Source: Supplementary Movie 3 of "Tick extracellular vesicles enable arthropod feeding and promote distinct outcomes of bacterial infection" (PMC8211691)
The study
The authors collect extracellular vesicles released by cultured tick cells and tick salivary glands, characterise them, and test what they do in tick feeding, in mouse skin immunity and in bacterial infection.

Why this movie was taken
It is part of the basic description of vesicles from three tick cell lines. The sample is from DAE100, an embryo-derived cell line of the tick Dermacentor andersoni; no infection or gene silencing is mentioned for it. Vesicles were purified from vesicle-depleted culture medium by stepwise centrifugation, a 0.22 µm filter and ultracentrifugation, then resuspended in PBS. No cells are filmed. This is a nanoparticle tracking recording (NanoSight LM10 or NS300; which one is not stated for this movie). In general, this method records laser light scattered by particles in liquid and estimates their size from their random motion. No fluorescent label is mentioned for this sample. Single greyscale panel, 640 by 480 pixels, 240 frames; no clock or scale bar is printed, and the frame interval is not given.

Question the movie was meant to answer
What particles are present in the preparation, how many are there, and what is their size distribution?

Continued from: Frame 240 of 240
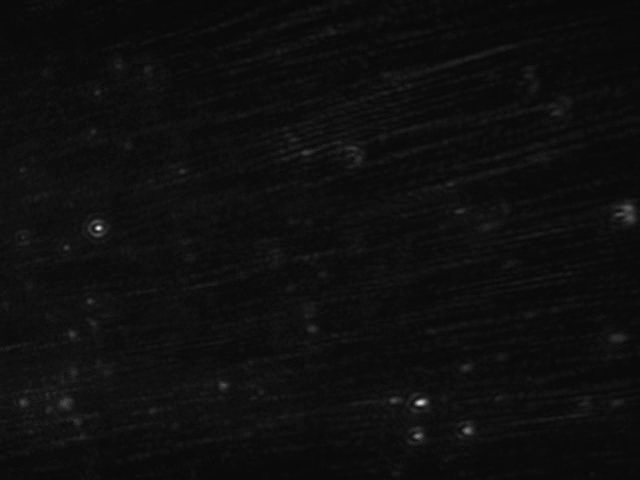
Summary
DAE100 tick cells probably shed most of these particles as extracellular vesicles, membrane sacs that in other systems carry proteins and RNA between cells. Tick saliva and salivary glands also yield such vesicles (PMC7378379). Purified into PBS, they have no visible propulsion; collisions with water move them, and smaller ones should diffuse faster. No clock is shown, so times are frame numbers.

About thirty scatterers are detected per frame (23 to 43, depending on threshold), with no trend. They wander independently, and throughout the movie they brighten, blur and vanish, mainly by exchange through depth. A weak leftward drift (154–163) and a clearer drift to the right and upward (178–200) come and go. The lower left corner particle flickers from the first frames, saturating repeatedly between 3 and 171 and most often around 98–155, then is mostly dim apart from occasional flares. A ringed particle at left nearly fades by 118 and strengthens again by 128 without being lost, so it did not burst; its rings then tighten around a bright core as it probably nears focus. A chain at lower right at 178 comes apart by 200. No fusion, fission or bursting is confirmed.

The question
The movie answers this partly. It shows a sparse, dispersed suspension of a few tens of detectable scatterers per view. Their mean squared displacement grows almost in proportion to elapsed frames (about 14-fold from 1 to 16 frames), as free diffusion predicts, so the sample suits tracking. Among 72 long tracks, diffusion coefficients vary by 39%, against about 25% expected by chance for one size, which hints at moderately mixed sizes among the brighter, longer-lived particles. Brightness does not clearly predict mobility, because depth and uneven light also change it.

I cannot give absolute sizes or a concentration without the frame interval, pixel scale, temperature, viscosity, observed volume and dilution. Particles too faint to detect are missed. Conventional tracking by scattering could not tell vesicles from lipoproteins in other samples (PMC10366660), so vesicle identity here rests on other evidence.

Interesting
1. The corner particle flickers irregularly from frame to frame while diffusing less than half as fast as a typical particle (1–180), so it is probably about twice as large. It could be a tumbling aggregate of vesicles or protein, perhaps formed during ultracentrifugation, which can clump vesicles (PMC6459479). Confidence is moderate for larger size but low for tumbling, because interference or a close neighbour could also cause flicker. Cryo-electron microscopy, detergent treatment and repeat recordings before and after ultracentrifugation would help.

2. Particles come close without visibly sticking: the lower-edge pair (117–154), the chain (178–200) and the corner particle and its neighbour (187–212). Surface charge or glycans might keep vesicles apart. Confidence is moderate that these separate, but low on the mechanism, since they may lie at different depths. Zeta potential, glycosidase treatment and varied salt would test it.

3. Another recording from uninfected DAE100 cells (Supplementary Movie 15) looks very different: a few huge, saturated, ringed scatterers and a steady sideways flow, which this movie lacks. Culture state, clumping after ultracentrifugation or instrument settings could each explain it. Confidence in the visible difference is high, but its cause is unknown. Replicate preparations recorded at one setting, with PBS and medium blanks, would show whether the cells really release larger particles.

